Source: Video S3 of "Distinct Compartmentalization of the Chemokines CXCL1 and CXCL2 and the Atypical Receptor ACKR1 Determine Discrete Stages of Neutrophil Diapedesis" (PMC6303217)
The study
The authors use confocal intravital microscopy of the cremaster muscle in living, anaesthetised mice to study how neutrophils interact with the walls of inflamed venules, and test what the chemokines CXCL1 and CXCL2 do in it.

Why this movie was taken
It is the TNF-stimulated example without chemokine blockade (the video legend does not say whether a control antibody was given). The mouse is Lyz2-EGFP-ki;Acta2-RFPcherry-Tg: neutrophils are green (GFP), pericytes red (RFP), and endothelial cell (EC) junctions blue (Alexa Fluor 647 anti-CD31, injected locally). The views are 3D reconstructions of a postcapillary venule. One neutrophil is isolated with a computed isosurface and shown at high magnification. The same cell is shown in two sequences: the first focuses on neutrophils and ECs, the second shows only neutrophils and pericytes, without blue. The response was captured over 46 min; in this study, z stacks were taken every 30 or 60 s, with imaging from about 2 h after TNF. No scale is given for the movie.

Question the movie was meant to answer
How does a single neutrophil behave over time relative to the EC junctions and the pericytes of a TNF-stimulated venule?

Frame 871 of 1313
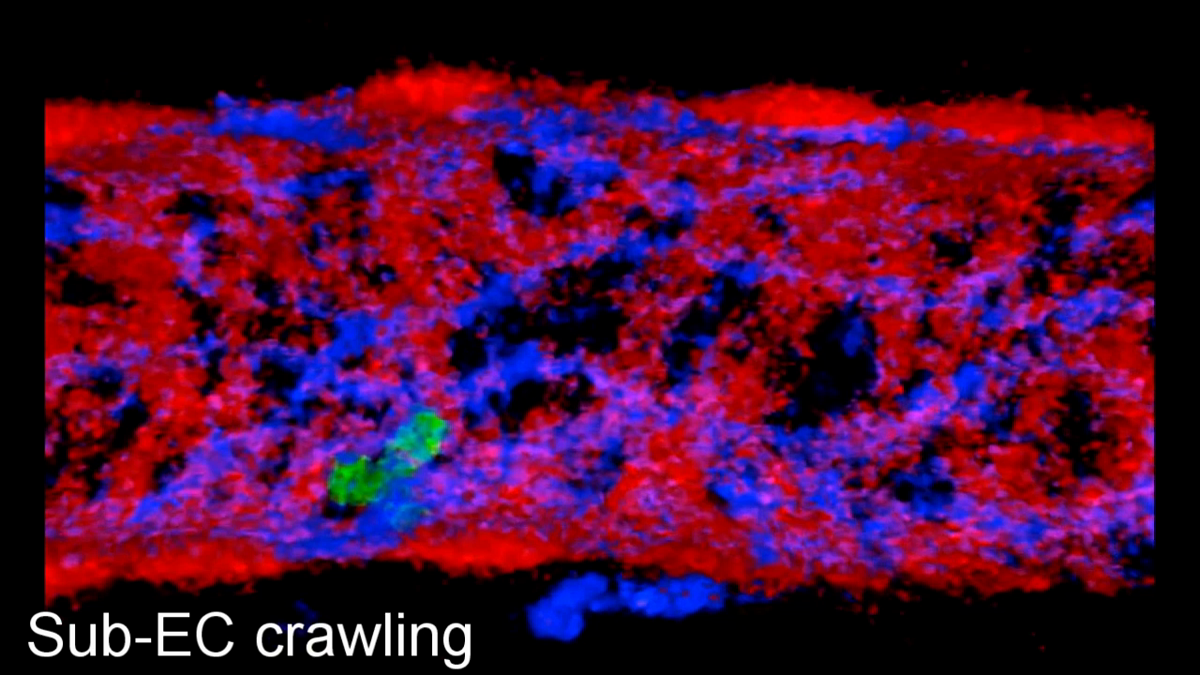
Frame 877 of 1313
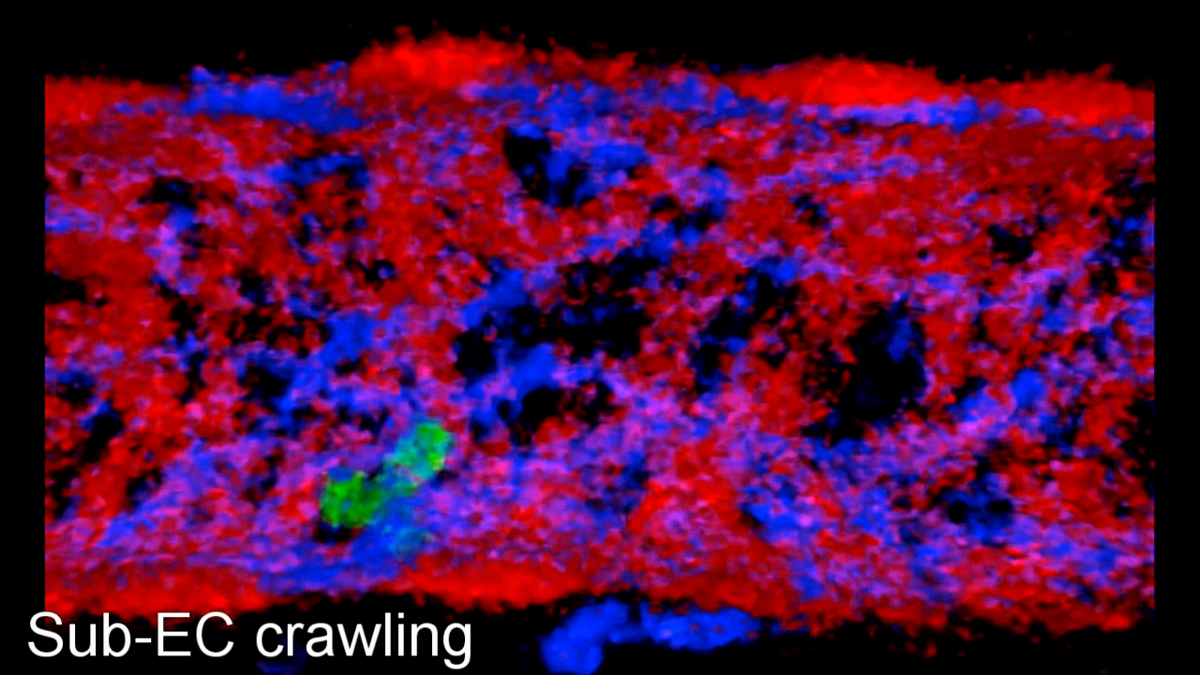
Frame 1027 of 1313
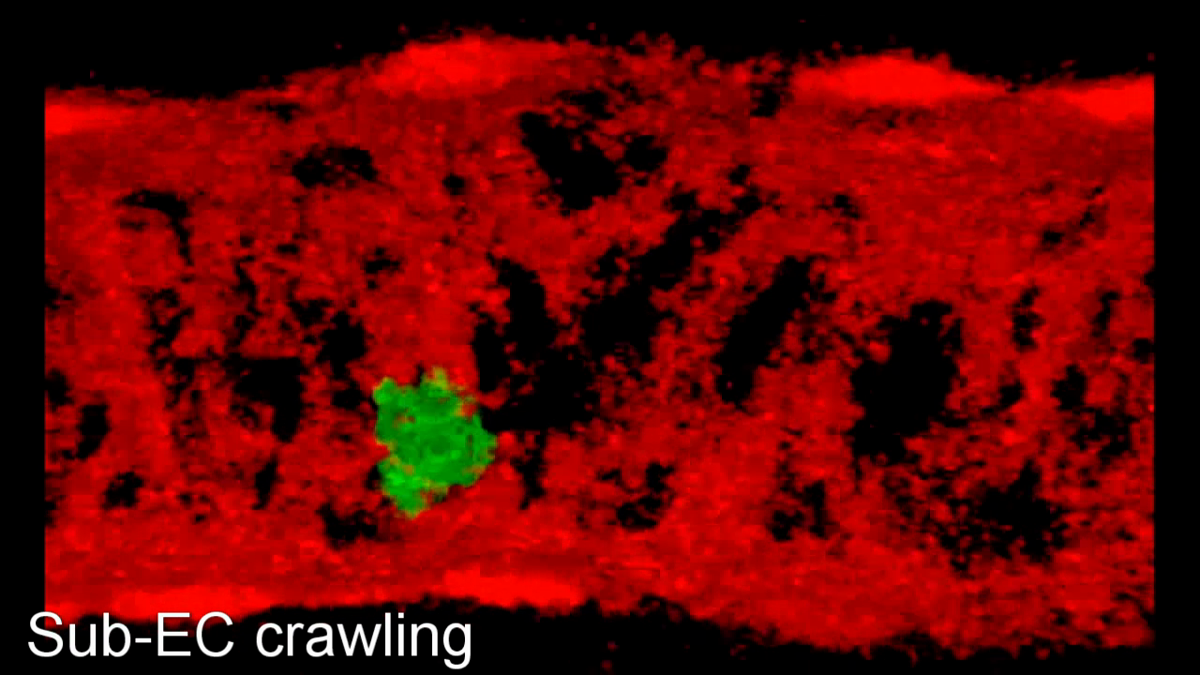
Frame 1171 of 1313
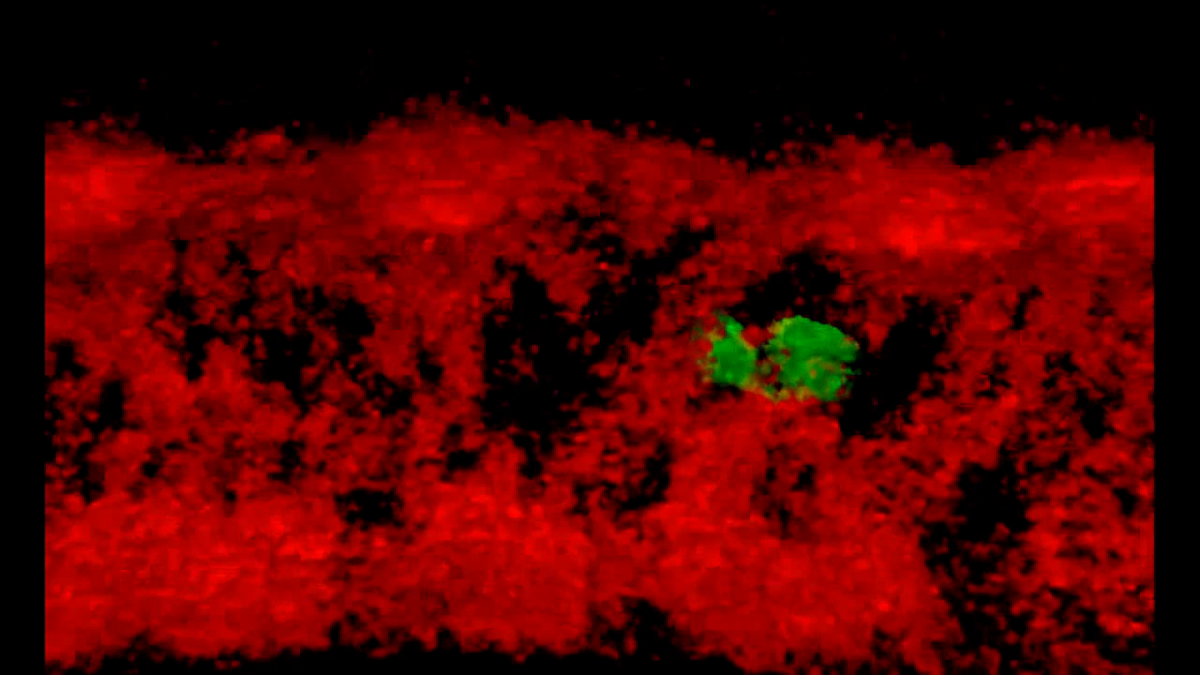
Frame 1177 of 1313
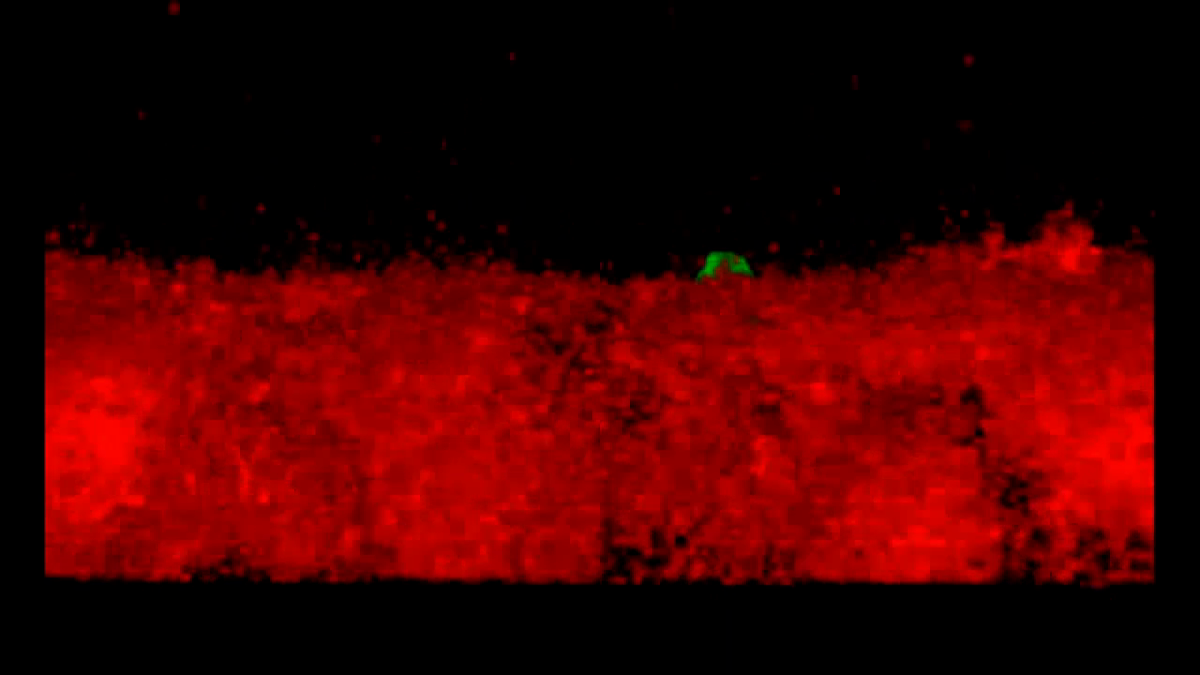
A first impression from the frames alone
A small pericyte opening becomes rounder and cleaner while the neutrophil presses on its edge, then turns ragged again after the cell leaves without using it. Seen: before the cell arrives (908, 942, 1009) the spot is small, ragged and partly bridged by pericyte signal. With the cell at its edge (1042, 1075) it is a distinct dark hole, and the cell's border is notched around it. Just after the cell moves on (1109) it is a smooth round hole. By 1142 it is ragged and partly filled again. Inference: a crawling neutrophil may locally and reversibly deform or relax pericyte edges while testing an exit it then rejects, which would be an abortive breach. The notes call gap outlines fluctuating but do not link this one to the cell. The neutrophil might also displace RFP-bearing cytoplasm, or noise and resampling may change the outline.

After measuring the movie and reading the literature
Pericyte opening flickers regardless of the neutrophil
A small opening in a venule's pericyte layer looks cleaner beside one crawling white blood cell, but across 41 time points it was not measurably cleaner during contact, and some openings the cell never touched changed as much or more.

The tests that the idea needs came out against it or could not be run. The opening should be cleaner during contact, and was not; untouched openings should stay steady, and several did not. Raw stacks, a side view of the cell at this hole and repeated contacts are unavailable.

Neutrophils that have crossed the endothelium crawl over the pericyte sheath and leave through its gaps. The first reader proposed that one crawling cell rounds and clears a small pericyte opening, then abandons it, and that it turns ragged again.

The appearance is partly real. The cell reaches the opening near frame 1039 and stays until about 1084 with a dark crescent beside it; the time point held over 1096-1108 shows a smooth dark hole. But the opening is present at all 41 time points, crossed by faint, changing red strands.

Using only pixels left visible during contact, and the same pixels with the cell distant, the mean dark fraction differed by -0.05 (8 contact versus 22 distant time points). Across nine smoothing and threshold settings, no more than 3 of 8 contact points exceeded the usual value. Just after contact, at 1090 and 1093, the hole was at its less-open end, and its largest area with the cell away came at 1114, when it should have been filling in.

One result leans the other way. After contact the opening is darker than before (0.61 to 0.70) and smoother, at nearly every setting. This led me to measure 11 other openings the cell never came within 25 px of. Three of them, never closer than 164 px, rose more and also smoothed; two had larger short excursions. One of those, beside the target, cleared from 0.38 to 0.79 and reverted while the cell was more than 100 px away, so the measure can detect a clean-up, and a clean-up needs no contact.

My reading, an inference, is that strands a few voxels wide (sampling) vary between stacks and slowly with time, while the cell hides 19-37% of the core and lends the rest a smooth border. Whether the variation is noise or genuine pericyte movement is untested. Gap edges near the cell were redder, not cleaner, perhaps from spill or blending.

The paper shows this cell's track (Fig. 3C) but no gap measurement that I found. Contact-induced pericyte relaxation and gap expansion are published (PMC3448630), and evidence on the need for contact conflicts (PMC6530229). This single episode does not decide that question. The other three movies offer no usable repeat.

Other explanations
1. Contact-induced pericyte relaxation or abortive breach (about 5%). For: later rise 0.61 to 0.70, smooth 1108-1126, known relaxation in other settings (PMC3448630). Against: nothing during contact, less open at 1090-1093, 3 of 11 untouched openings rose more. No side view or protrusion into this hole was available.
2. Regional slow change in gap appearance independent of contact (about 5% as sole cause; may contribute). For: 3 of 11 controls rise and smooth as well. Against: changes are not uniform; the right-hand opening falls 0.57 to 0.44.
3. Optical or rendering effect of the cell (contributing). Gap-edge pixels 10-20 px from the cell are less dark (-0.16; shifted-time null -0.10 to -0.01), opposite to cleaning. GFP spill or blending could do this; real narrowing is not excluded.
4. Another neutrophil, hidden by the isosurface mask, in the hole (under 5%; untestable here).

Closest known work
PMC3448630 (opened, passages), the nearest: neutrophil contact relaxes pericytes (RhoA/ROCK) and expands gaps. Same: contact-dependent gap change. Differs: inflamed tissue after staining and cultured pericytes; I found no passage on a single gap opening and re-closing in vivo. That would be the new part, and it is not supported here.
PMC6530229 (opened): review; Proebstl 2012 found gap enlargement independent of neutrophils, PMC3448630 found it contact-dependent.
PMC9672103 (opened): ICAM-1/CXCL1-rich exit gaps; no gap dynamics in the passages read.
PMC3608600, PMC6456621 (abstract openings only): pericyte crossing in vitro; exit hotspots. Proebstl 2012 not available.

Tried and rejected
Area and circularity: unusable in contact because the red-dark cell merges with the opening; replaced by mask-matched dark fraction and edge/area. The synthetic clean hole scoring 1.0 is true by construction, so the detection control I rely on is the right-hand opening's visible clean-up. Frame 1006 had circularity 0.71 with the cell 99 px away, but the hole was then split, so this is weak. Near-versus-far field map and distance bins: no cleaning near the cell. Drift registered; mean red stays 118-125, so no bleaching step.

